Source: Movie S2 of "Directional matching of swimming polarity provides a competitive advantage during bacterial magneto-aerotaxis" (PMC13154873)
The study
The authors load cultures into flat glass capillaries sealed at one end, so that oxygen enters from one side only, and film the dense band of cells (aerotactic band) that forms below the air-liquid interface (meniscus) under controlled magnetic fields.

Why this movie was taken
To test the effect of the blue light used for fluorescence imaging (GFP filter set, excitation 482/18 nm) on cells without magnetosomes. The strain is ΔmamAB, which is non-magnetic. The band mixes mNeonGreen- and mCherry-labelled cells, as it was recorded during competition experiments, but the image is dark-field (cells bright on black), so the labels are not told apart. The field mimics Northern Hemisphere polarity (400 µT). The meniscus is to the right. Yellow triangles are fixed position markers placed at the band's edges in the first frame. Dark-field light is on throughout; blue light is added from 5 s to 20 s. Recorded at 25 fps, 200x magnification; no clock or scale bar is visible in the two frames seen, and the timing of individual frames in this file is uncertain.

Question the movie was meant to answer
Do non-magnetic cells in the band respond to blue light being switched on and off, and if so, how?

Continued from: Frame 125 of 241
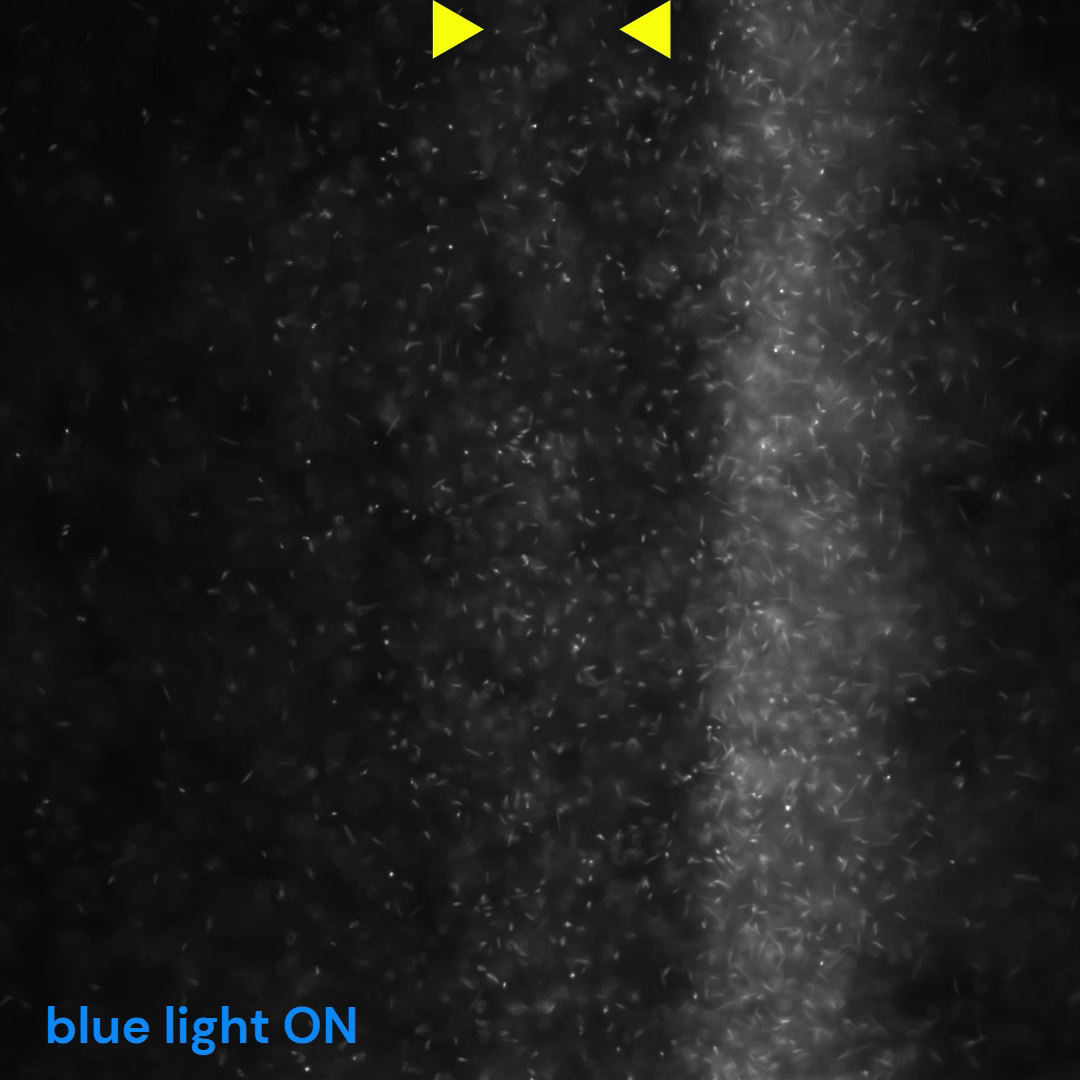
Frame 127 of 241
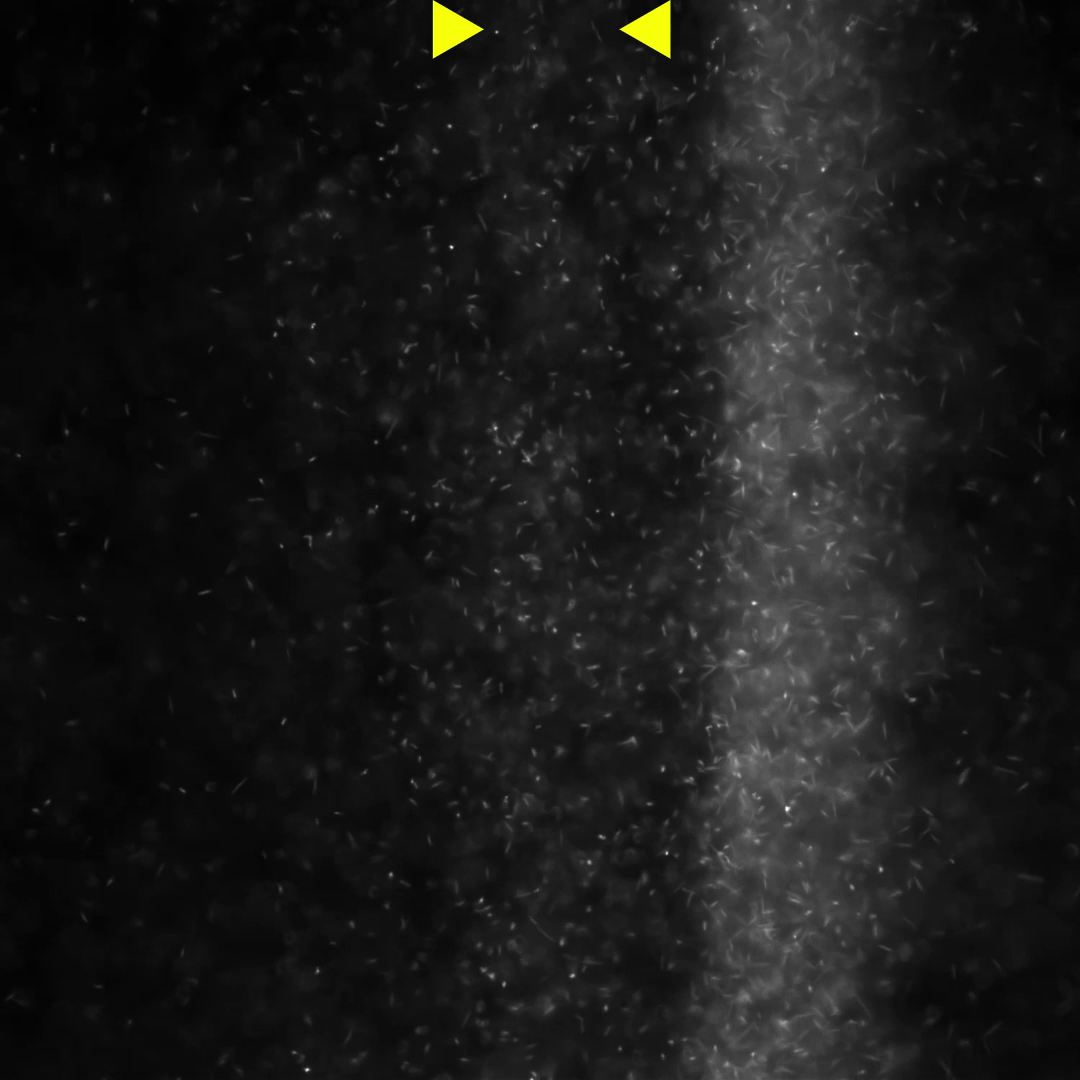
The blue light has just been switched off, and the ΔmamAB band still sits where the light drove it, close to the meniscus and with its sharp rear edge. Going by the label and the stated 5–20 s window, only a fraction of a second has passed. Cells could swim only a short way in that time, so no return would be expected yet.

The whole field, background included, dims together, which fits the lost contribution of the blue light, not a loss of cells. Many cells have changed position, so motility survives the exposure, and the stuck cluster at the old site stays put. Some cells in the band leave bent or V-shaped streaks, probably turns caught during the exposure. Similar streaks were present under blue light, so they give no sign of a response to the drop in light.

What follows will test reversibility. A prompt retreat would favour a sensory or energy-taxis signal over lasting photodamage. A delayed or slow one would be harder to read, because even cells that regain their old preference at once must wait for oxygen to diffuse back behind the band.

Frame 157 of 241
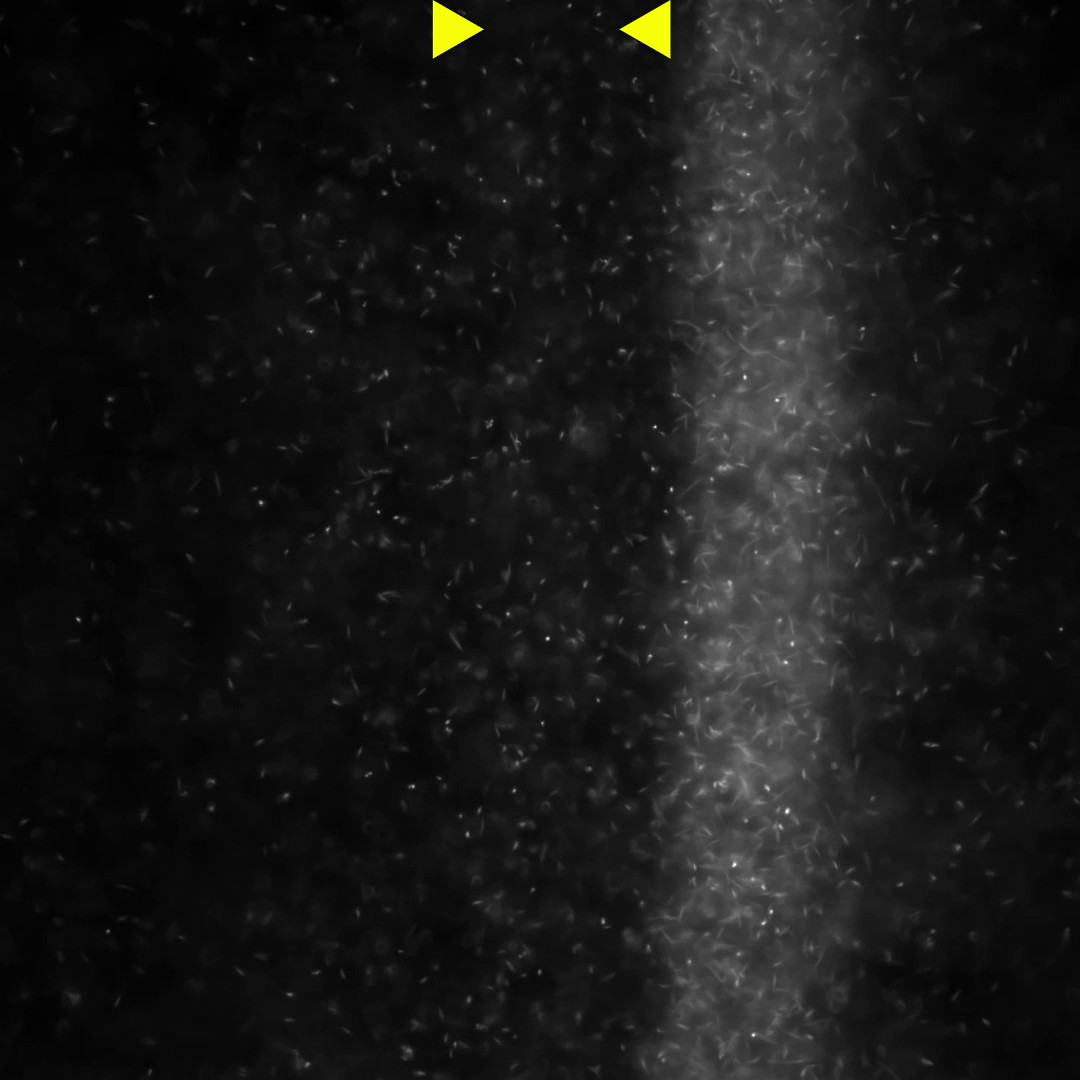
The ΔmamAB cells are starting to return toward their original position now that the blue light is off, so the displacement is at least partly reversible. The band first edges very slightly further toward the meniscus for about one and a half seconds, then both edges drift back together, by about a fifth of the band's width. That delay is about as short as the one after the light came on, but the retreat itself is only about a third as fast as the first spreading. The band stays compact and motile throughout, unlike the one-sided spreading after light onset.

The quick turn-round fits a rapid sensory reset, and the slow retreat does not exclude one. The band's own respiration probably keeps oxygen low behind it, so cells that again prefer less oxygen find their zone only slightly farther from the meniscus. They would then retreat only as oxygen diffuses inward and the gradient rebuilds. Slow recovery from photochemical damage would look similar.

The group left at the old site becomes more diffuse without visibly re-forming a band. That fits cells dispersing in nearly anoxic water, with little oxygen gradient to hold them.

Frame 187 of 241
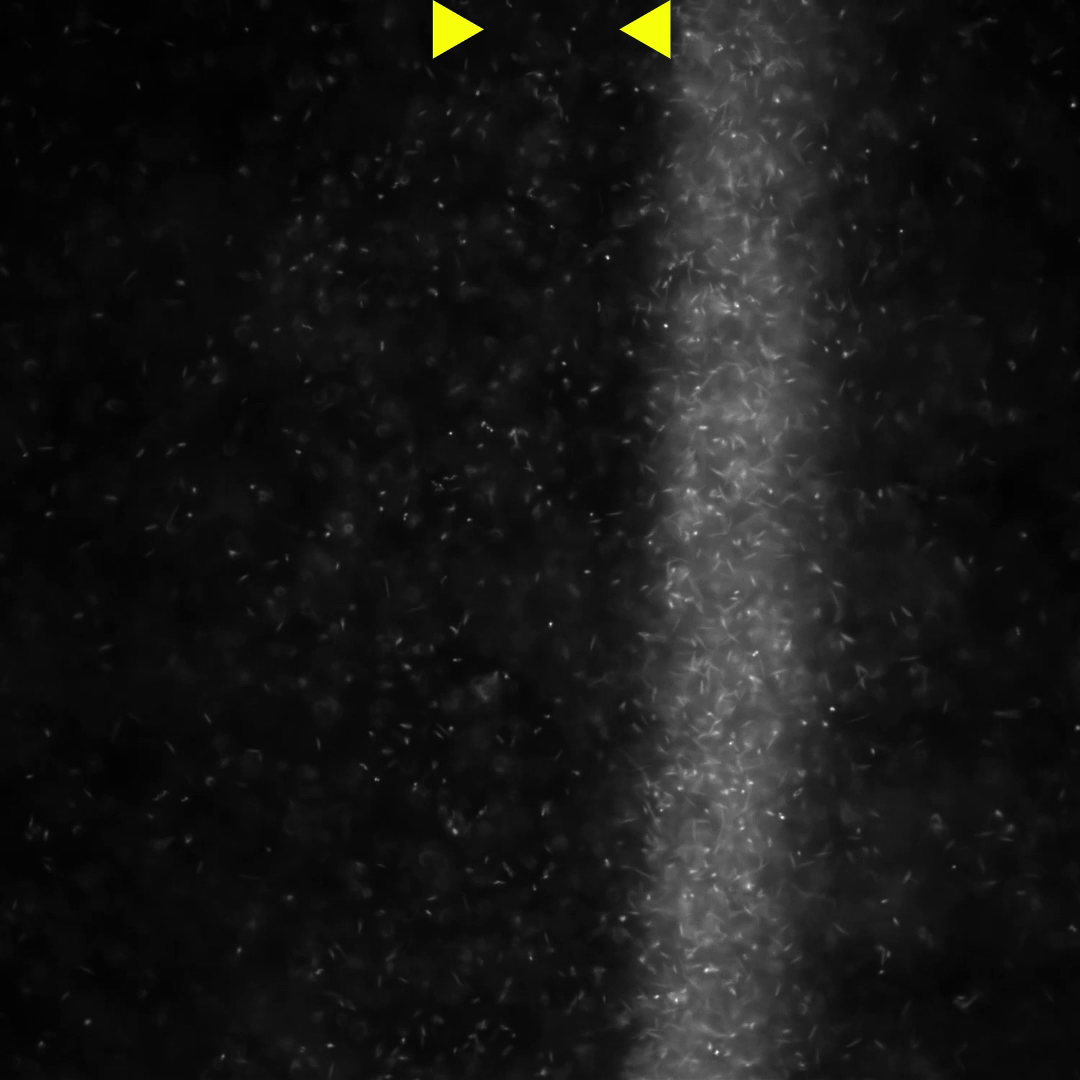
The ΔmamAB cells continue back toward their original site, and their band tightens as it goes. The retreat is gradual and shows no acceleration. The oxygen-side edge withdraws by about a quarter of the band's width and the rear edge by less than half as much, so the band ends about a seventh narrower and more crowded. It still lies almost wholly on the meniscus side of its first position, so recovery remains much slower than the response to light onset.

This asymmetry suggests that cells on the oxygen side are again turning back from oxygen they tolerated under blue light. The rear may lag because the water behind is still too anoxic until oxygen diffuses inward; slowly fading photochemical effects remain possible.

The group at the old site thins further. Some of its cells may be rejoining the band and others dispersing, but no second band forms there. Swimming cells still point in mixed directions, so the return also needs no visible magnetic alignment.

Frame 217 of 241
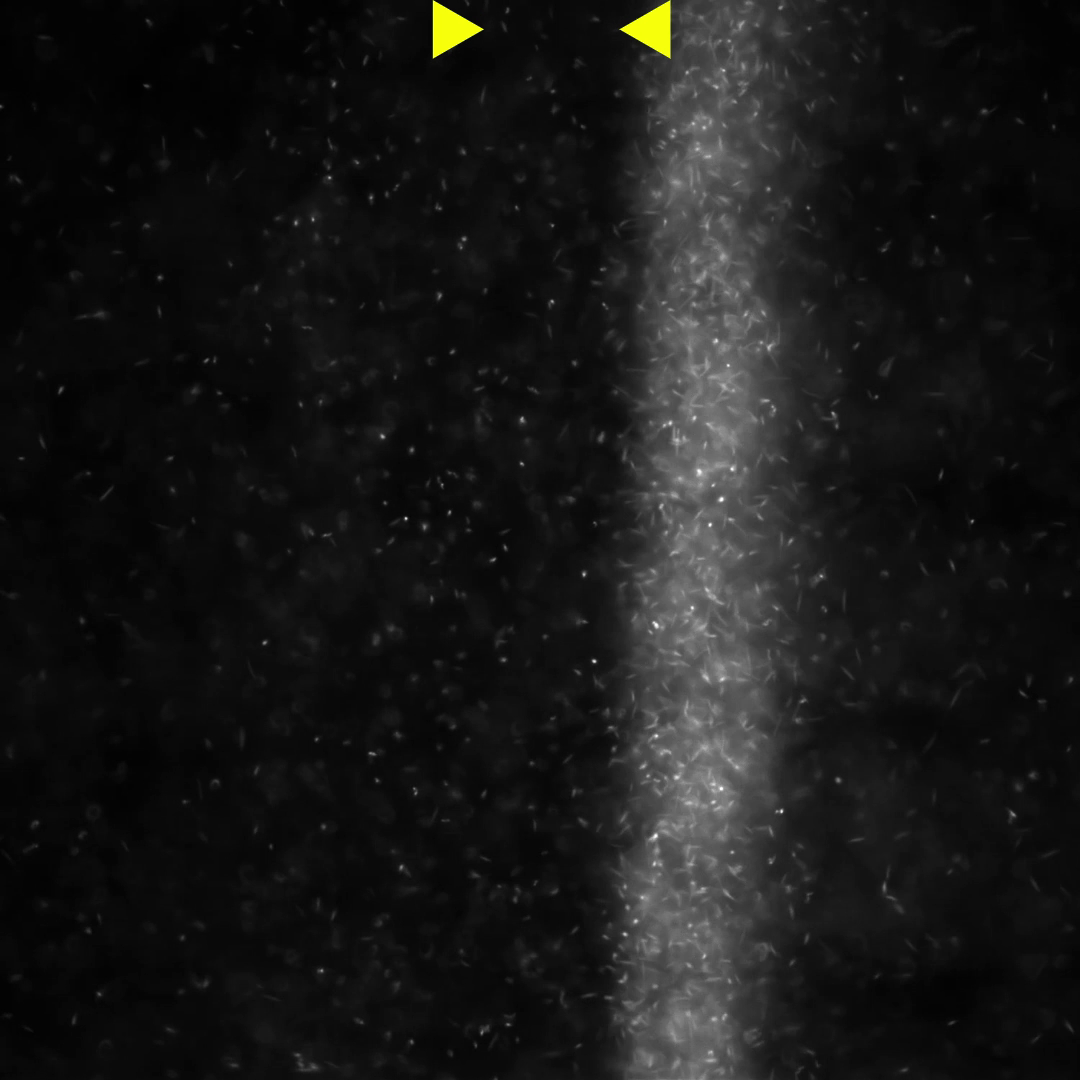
The ΔmamAB cells keep retreating toward their original oxygen zone, and their band contracts further. Both edges move away from the meniscus at a slow, fairly even pace, the oxygen-side edge by roughly a fifth of the band's width and the rear by somewhat more than half as much. This leaves a narrower, denser band whose crowded part still lies just on the meniscus side of its first position; only the sparse fringes of the old and new zones overlap. Because the edges move unequally, simple drift of the liquid cannot explain the retreat.

Narrowing suggests that cells turn back within a tighter oxygen range, probably because their crowded respiration keeps the gradient steep. Recovery has now lasted about as long as the whole light exposure, yet remains incomplete. This fits a limit set by oxygen diffusing back into depleted water, although slow recovery of a light-damaged respiratory component would look similar.

Cells at the old site stay sparse and form no second band, so the return is mainly movement of the relocated band. Orientations remain mixed.

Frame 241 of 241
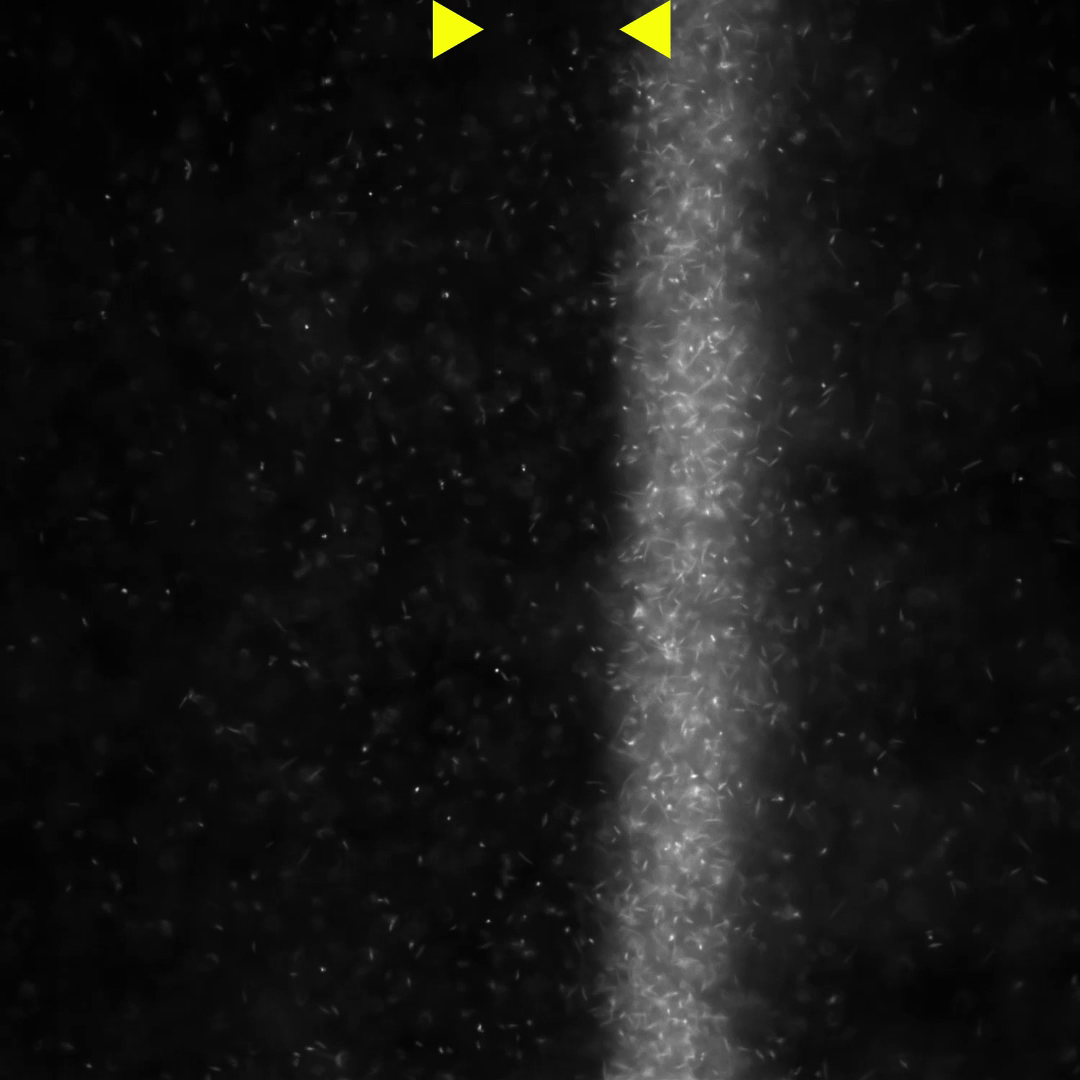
The ΔmamAB cells are still returning toward their original oxygen zone when the movie ends. The compact band slips back slowly, its oxygen-side edge by about a sixth of a band width and its rear edge by about half as much, so it narrows only slightly. Its crowded part still stops short of its first position, by about a third of the original band width. Judged by frame count, recovery has now outlasted the light exposure itself, so full reversibility is not shown here.

Together, the sequence shows that blue light drives most cells up the oxygen gradient, and that they stay motile and partly recover without magnetosomes or visible alignment. A shift in energy sensing or local oxygen would fit, with the return probably paced by oxygen diffusion or slow photochemical recovery. In other work, cells lacking the FAD-binding oxygen receptor CetBA2 formed wider bands nearer the meniscus (PMC12442639), much as these cells do under blue light. Such a flavin sensor is therefore a plausible target, but this is a guess that receptor mutants under light could test. The few cells at the old site form no second band.

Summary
*M. gryphiswaldense* cells form an aerotactic band where oxygen diffusing from the meniscus meets their own respiration. In earlier work they swam by run-and-reverse (PMC4077765), and deleting the main chemotaxis operon abolished aerotaxis (PMC12442639). Times here assume about 6 file frames per second, which puts the light-on label at roughly 5–21 s and the end at about 40 s.

Before blue light, the ΔmamAB band held its position while individual cells turned over. After a lag of a little over a second, cells spread toward the meniscus, and by about 8 s the band had loosened. By about 13 s most had gathered into a dense zone nearer the oxygen supply. By light-off this was a compact band a little over two original band widths from its start, still advancing slowly, with a sparse group left behind.

After light-off, the band edged on for about 1.5 s, was retreating by about 23 s, and narrowed as it went. At the end it had recovered somewhat under half the displacement. Light probably shifted the preferred oxygen zone, or oxygen itself, without abolishing aerotaxis.

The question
Yes. The non-magnetic cells respond to blue light by moving up the oxygen gradient toward the meniscus, and after light-off they move slowly back. Compare frames 1 and 31 (baseline), 47–125 (advance and new band), and 127–241 (retreat). Neither magnetosomes nor visible alignment with the field is required. The companion movies support this: the wild type also moves toward the meniscus under blue light (Movie S1), a non-fluorescent wild-type band also shifts (Movie S4), so the label is not needed for a shift, and green light causes only a very slight displacement while it is on (Movie S3).

Reversibility is answered only partly, since the return is incomplete at frame 241. In Movie S3 the band also moved away from the meniscus after green light-off, past its starting position, so part of the retreat here may not be recovery from blue light. The mechanism is not revealed: reversals could not be followed and oxygen was not measured.

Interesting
1. The first spreading is much faster than the return, although both begin after similar short lags. The asymmetry is clear; its cause is not. Oxygen may need to diffuse back into depleted water, or a light-affected respiratory component may recover slowly. Oxygen measurements and varied light doses could separate these.

2. Some cells do not join the relocated band (frames 80–125), and they thin out without forming a second band. Most change position, so they are not simply immotile. They could be less responsive, differently illuminated, or enriched for one label; mNeonGreen absorbs this light. I am confident the group exists, but unsure why. Two-colour tracking and swapped labels would test this.

3. The band under light is about 1.7 times as wide as the original (frame 125), then tightens to about 1.2 times (frame 241). Mutants lacking the flavin-binding oxygen receptor CetBA2 likewise form bands nearer the meniscus and up to twice as wide (PMC12442639), so light may weaken such an oxygen-repellent signal. That is a guess from resemblance; a shallower oxygen gradient could also widen the band. Illuminating CetBA2 mutants, with oxygen measured, would distinguish these.

